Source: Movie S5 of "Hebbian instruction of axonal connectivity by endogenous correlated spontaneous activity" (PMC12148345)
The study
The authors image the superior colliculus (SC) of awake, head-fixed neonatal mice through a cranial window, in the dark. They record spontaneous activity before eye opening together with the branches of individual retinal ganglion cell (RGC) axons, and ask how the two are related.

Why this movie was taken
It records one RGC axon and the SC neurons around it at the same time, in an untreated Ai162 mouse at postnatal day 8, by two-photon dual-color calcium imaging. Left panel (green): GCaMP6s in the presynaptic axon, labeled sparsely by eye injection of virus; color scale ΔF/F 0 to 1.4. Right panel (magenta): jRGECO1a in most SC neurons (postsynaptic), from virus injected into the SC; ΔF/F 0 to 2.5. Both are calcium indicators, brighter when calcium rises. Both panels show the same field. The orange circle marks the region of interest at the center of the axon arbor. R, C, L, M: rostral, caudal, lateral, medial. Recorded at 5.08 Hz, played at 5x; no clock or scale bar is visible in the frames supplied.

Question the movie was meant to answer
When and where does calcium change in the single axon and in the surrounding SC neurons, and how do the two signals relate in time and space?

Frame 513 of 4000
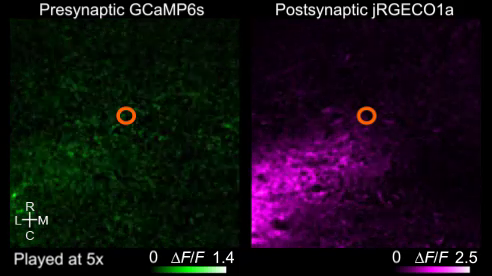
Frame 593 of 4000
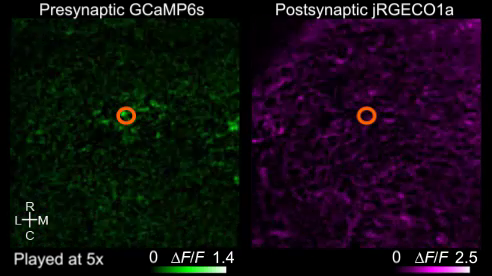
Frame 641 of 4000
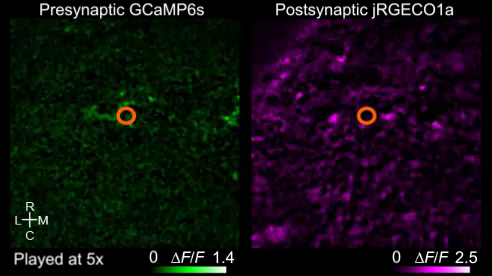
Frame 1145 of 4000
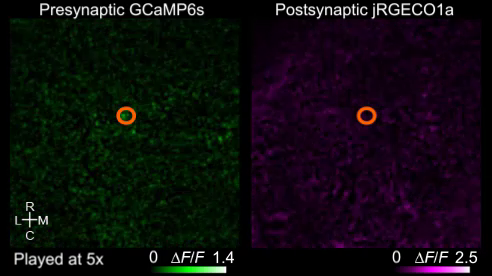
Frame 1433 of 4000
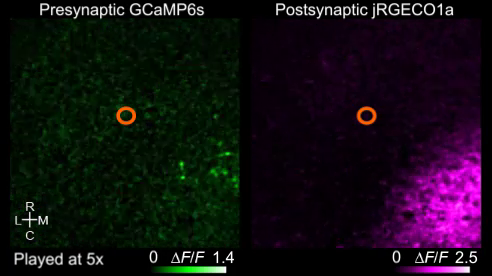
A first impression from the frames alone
The arbor's long axis lies roughly parallel to the wave bands that cross it. When the axon fires (571, 2510, 3417-3422), GCaMP6s extends furthest from caudolateral to rostromedial. The SC bands tilt the same way in 513, 1529, 2457-2510 and 3417-3489, although wave three travels inward from the rostrolateral side and wave four sweeps rostrally. The notes follow direction of travel but not this shared tilt. Branches along a wavefront meet active SC neurons at about the same time, so a Hebbian rule would be expected to favour elongation along the usual front. This is one arbor and four waves, so the match could be chance.

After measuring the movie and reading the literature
Axon axis follows pooled activity, not each front
The axon's branches do stretch along a tilted axis, but at the arbor only one of four waves has its front clearly along that axis; the area that lights up, and activity pooled over all waves, are stretched in roughly the same direction, a match the source paper already reports for groups of axons.

The first reader saw a retinal axon stretched from caudolateral to rostromedial and thought the activity bands crossing it share that tilt, so branches along a front would meet active neurons together and be kept.

What cannot be tested comes first. The movie has no anatomical stack, no branch follow-up and no midline, so neither the cause of the arbor's shape nor branch survival can be judged.

The arbor half is right: the axis is about 28° from mediolateral (bootstrap 13-42°) and about 1.9 times longer than wide.

The front half mostly fails. Timing each wave's arrival, 1 of 4 fronts lies within 15° of the arbor: wave 3. Waves 1 and 2 are at least 45° off at every radius. Wave 4 curves, from 62° off near the centre to 16° at 90 px. In 3 of 4 waves the two ends of the arbor's axis are recruited 4-5 s apart; yet in 2 of 3 measurable waves this is still less than across the axis, which favours the reader.

The tilt the reader saw is partly real. The bright area's edge is within 15° of the arbor in 2 of 4 waves, and each wave's footprint during firing is within 13° in 4 of 4, though clipped by the frame. Correlation pooled over the movie lies at 17-27° and at 3-35° when one wave is dropped.

Three other single-axon movies also have arbors tilted 22-39° from mediolateral, in the same anatomical sense. One axon lacks β2 receptors and one was under MK-801, so they are comparisons, not replicates. Over all four movies 3 of 15 fronts are within 15°, near the chance 2.5; the rotation test gives p = 0.12. Pooled maps are nearer to arbors than rotation predicts (p 0.007-0.027), but in the other three they are 14-38° off, and swapping arbors between movies does nearly as well. A shared map axis would explain that too.

The source paper reports the group result: lateral arbors 18.7 ± 3.7°, lateral correlation maps 17.7 ± 2.7°, described as accumulated and not individual wavefronts, with less mediolateral extension in FRMD7 mutants and after chronic MK-801.

I conclude, at 0.85, that local fronts are not generally parallel to this one arbor, and at 0.6 that its match to pooled activity is the published effect. The contrast between footprints and fronts is a small remaining observation from four waves.

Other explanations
1. Alignment with the usual wave front (the reader's reading). For: wave 3 (12° off), wave 4 at 90 px (16° off), band edges in 2 of 4 waves, smaller onset difference along than across in 2 of 3. Against: waves 1 and 2 are at least 45° off at every radius; 3 of 15 fronts within 15° over four movies, near chance. Likelihood 0.1; four waves in 13 minutes cannot define a usual front.
2. Arbor and activity both follow an anatomical axis of the map, without instruction by waves. For: 4 of 4 arbors tilt the same way in body coordinates (28, 28, 39, 22°), including one β2-knockout axon; swapping arbors between movies costs little, as a shared axis would predict. Against: the paper's FRMD7 and chronic MK-801 groups have less mediolateral extension. Not separable here; 0.35 that it accounts for most of this movie's match.
3. Chance agreement in one field. For: arbor interval is ±14°, four waves. Against: p 0.007-0.027 across movies, but that rests partly on the common mediolateral tilt. 0.2.
4. Diffuse green glow shaping the apparent arbor. Against: high-passed axis persists at 15-33° in all 4 events. 0.03.
(These overlap and need not sum to 1.)

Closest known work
Nearest: PMC12148345 (source paper, opened): lateral arbors and accumulated correlation maps share a mediolateral tilt; differs in comparing group angles rather than each front with its own arbor. What is left as new is only a small descriptive contrast: at one arbor, 1 of 4 fronts was aligned while footprints and the pooled map were. PMC10181181 (opened by word search): model in which net retinal-wave direction scaffolds the SC orientation map; the passages seen concern tuning, not axon arbors. PMC4960261 (opened by word search): review, no match for wavefront, direction or elongation. PMC12633556: abstract opening only. Xu et al. 2011, cited by the source for midline arbors, was not found in the search.

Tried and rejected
Front alignment under five timing definitions, two smoothings and radii 25-90 px: 1 of 4, with wave 4 reaching 16° at 90 px; wave 3 shows the method can detect alignment. Pooling fronts over four movies against rotated arbors: mean cos 0.23, p 0.12, highest in S9. S2 wave at frame 358 dropped (R2 0.08-0.17). A strong pooled-map claim in every movie: rejected, only this movie is within 15° on all six measures. Arbor-specific pairing: swap rank 2-14 of 24, weak. Early wave 2 does not cross the arbor. Not testable: branch survival, anatomical axis, causal role of activity.

